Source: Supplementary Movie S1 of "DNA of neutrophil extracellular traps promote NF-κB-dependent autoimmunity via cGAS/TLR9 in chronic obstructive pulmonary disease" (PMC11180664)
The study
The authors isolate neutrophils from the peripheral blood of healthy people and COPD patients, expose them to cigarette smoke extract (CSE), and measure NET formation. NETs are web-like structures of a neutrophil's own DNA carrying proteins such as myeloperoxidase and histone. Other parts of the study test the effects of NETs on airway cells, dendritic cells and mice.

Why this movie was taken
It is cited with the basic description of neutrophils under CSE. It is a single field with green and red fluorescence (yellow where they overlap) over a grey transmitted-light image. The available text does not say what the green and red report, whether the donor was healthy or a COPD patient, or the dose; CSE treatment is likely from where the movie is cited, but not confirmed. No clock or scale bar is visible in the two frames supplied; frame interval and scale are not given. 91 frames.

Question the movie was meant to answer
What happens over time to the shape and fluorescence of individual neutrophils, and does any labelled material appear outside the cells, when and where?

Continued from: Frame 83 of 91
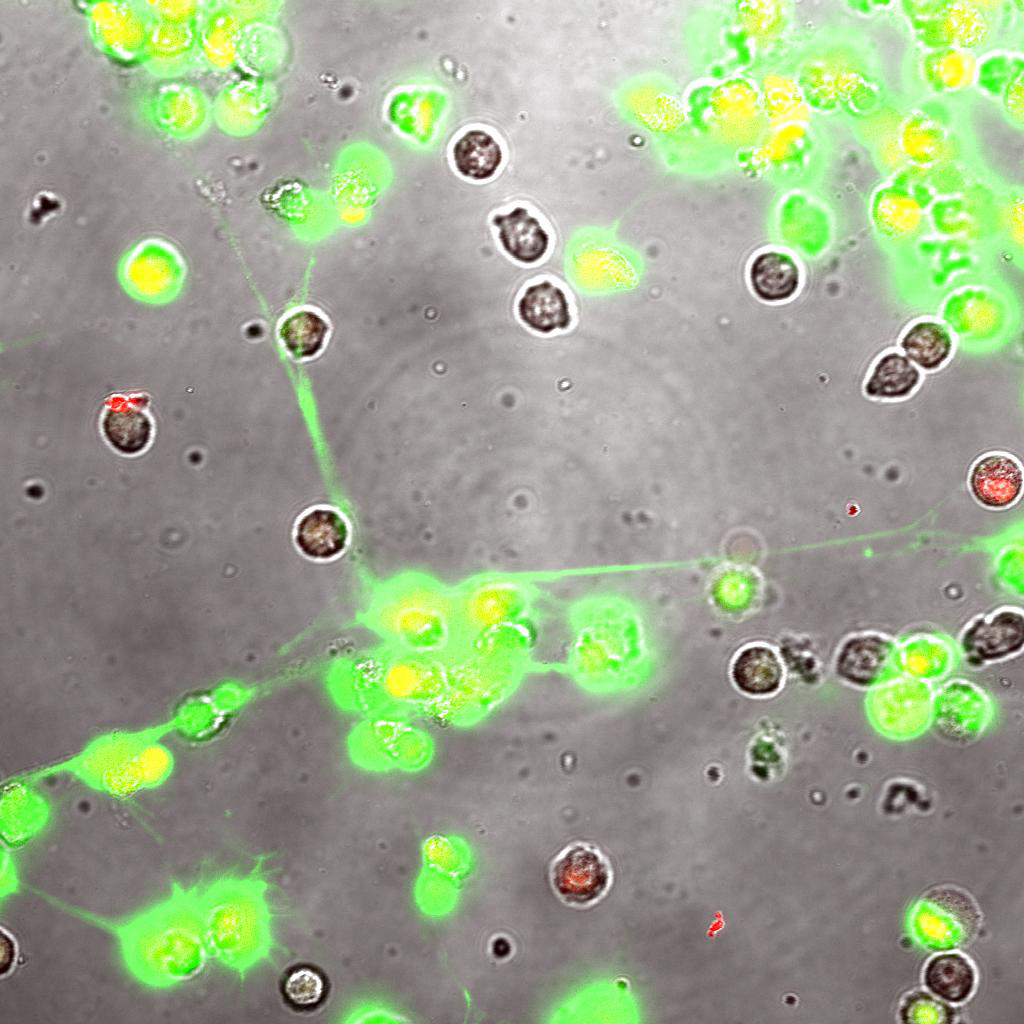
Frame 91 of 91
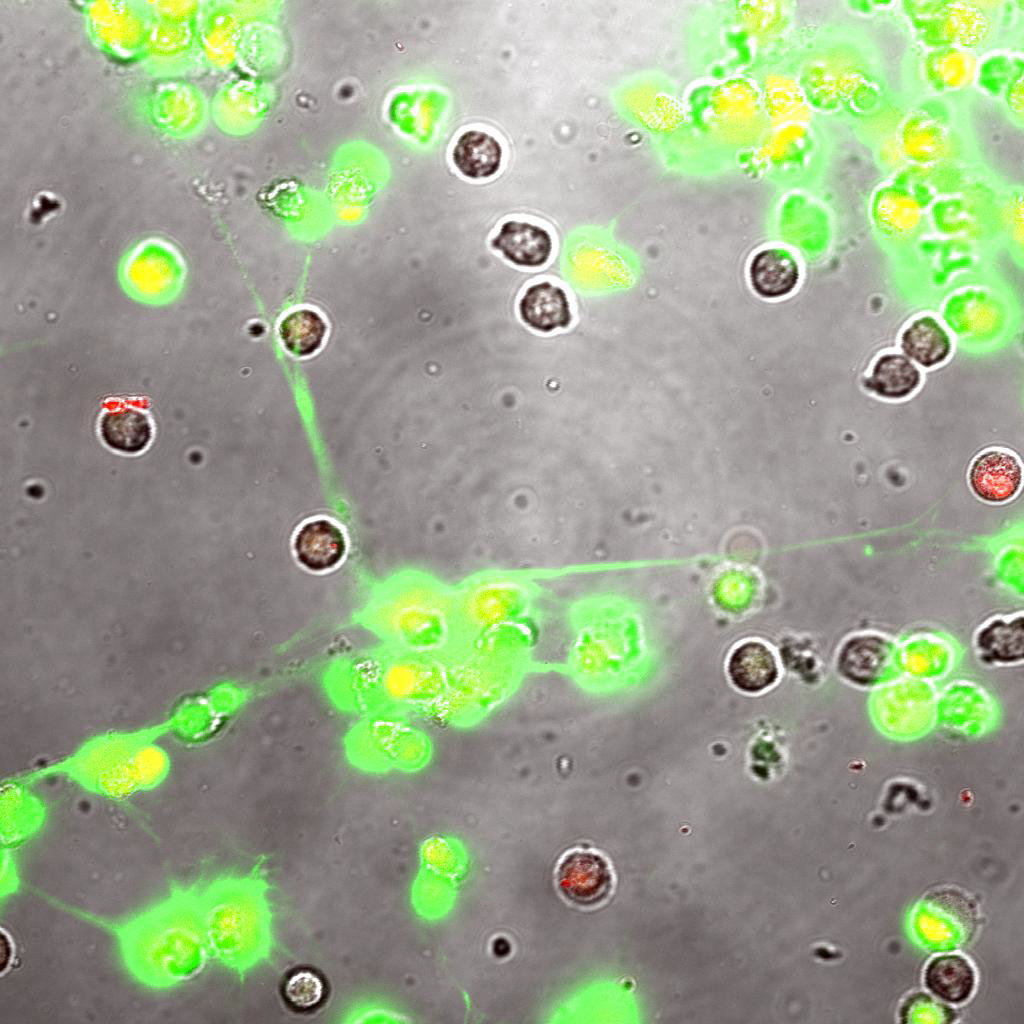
The neutrophils end the movie still split between cells that hold their boundary and cells that fill with label. In the right-hand group, the cell in which two lobes appeared earlier now fills further: the first label brightens over several frames into clumps occupying more of the body, and a labelled rim bulges on its outer side. This fits a failing membrane letting dye reach nuclear material, perhaps with some chromatin loosening, but no fibre leaves it. Around the doubly labelled cell above it, a fringe of the first label widens outside the visible outline and draws to a short point in the last few frames. This is a candidate for local leakage, but a weak one, since other bright cells also gain wider glows as focus leaves them.

The bounded cells keep active cortices. The lower cell of the touching pair rounds up to one small knob, and an upper-central cell turns and broadens toward its partner. The left-edge neutrophil still carries its adherent material as a flattened cap on its surface, with no sign of engulfment. The cell beside the long strand slips a short way along it toward the central cluster while the strand stays nearly still, again suggesting contact rather than origin.

Established halos and strands persist almost unchanged. Overall, the movie supports contained death and surface remodelling in individual cells; the extracellular material, compatible with NETs, mostly predates filming, and its identity remains unproven.

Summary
Neutrophils can die with chromatin contained or, in NETosis as known from other work, decondense it and release it with granule proteins. At frame 1 this population was already mixed: round granular cells, knobby cells, and haloed cells and aggregates whose label extended beyond their bodies. Focus then climbs through the whole movie: substrate specks are sharpest near frame 5, an inert fragment near 13, most cells by 17–29, and the long strand from its base (about 33) to its far part (about 59). So the internal label that bounded cells gained by frame 23, their later fading, and the successive appearance of strands are mostly what rising focus would reveal.

From about frame 35, most knobby cells withdrew their protrusions, and many were nearly round by frames 71–91. Debris beside them stayed ragged, so this smoothing is real. A minority filled with label inside a closed outline, against the general fading: one right-hand-group cell by 35–47, one lower-right cell from about 41 onward, one at the lower edge from about 59, and another right-hand-group cell most clearly from 65 to 91. This is probably dye entering a condensed nucleus through a failing membrane. Halos and strands persisted with little sign of true extension. CSE exposure is likely but unconfirmed.

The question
Partly. Individual neutrophils clearly follow different paths: protrusions retract (frames 23, 47, 71, 91), or label accumulates in compact internal masses (lower-right cell, 41–91). Labelled material lies outside cells from frame 1, as halos and sheets around aggregates; long strands appear by frame 23, look more continuous by 47, and show fine branches by 53–91. Because a sloping strand sharpens outward as focus climbs, these times do not date release, and most of this material probably predates filming. The best late candidate for new extracellular label is the fringe around a doubly labelled cell of the right-hand group (79–91), and it is weak. No bounded cell was seen ejecting a strand. Unknown labels, dose, donor and frame interval prevent identifying the material as NETs, timing its release or attributing it to CSE.

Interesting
Knobby neutrophils smoothed in many places without flooding with label (frames 23–91), whereas in NETosis chromatin fills the cell as it rounds (PMC6138659). This could be recovery from isolation stress, an osmotic or temperature response, or rounding before slow death. The shape change is certain; its cause is not, and the accompanying label loss is unsafe to interpret because inert debris faded too. Untreated controls, focus-locked stacks, osmolality checks, myosin inhibition and a viability dye would separate these.

Two round cells, lower-centre and right-edge, kept mainly the second label without filling with the first (frames 23–91). They may be another granulocyte type, such as eosinophils, or neutrophils in a different state. Confidence is low. CD16 and Siglec-8 staining, with unstained controls, would test this.

The long strand shifted sideways by roughly a third of a cell diameter in the same direction as the cell seated at its fork (frames 23–91), and a chain of cells lies along another strand. Strands raised above the substrate may mechanically tether cells, with low to moderate confidence; flow or drift could mimic this. DNase during imaging, plus DNA, myeloperoxidase and histone staining, would test composition and release of the tethered cells.

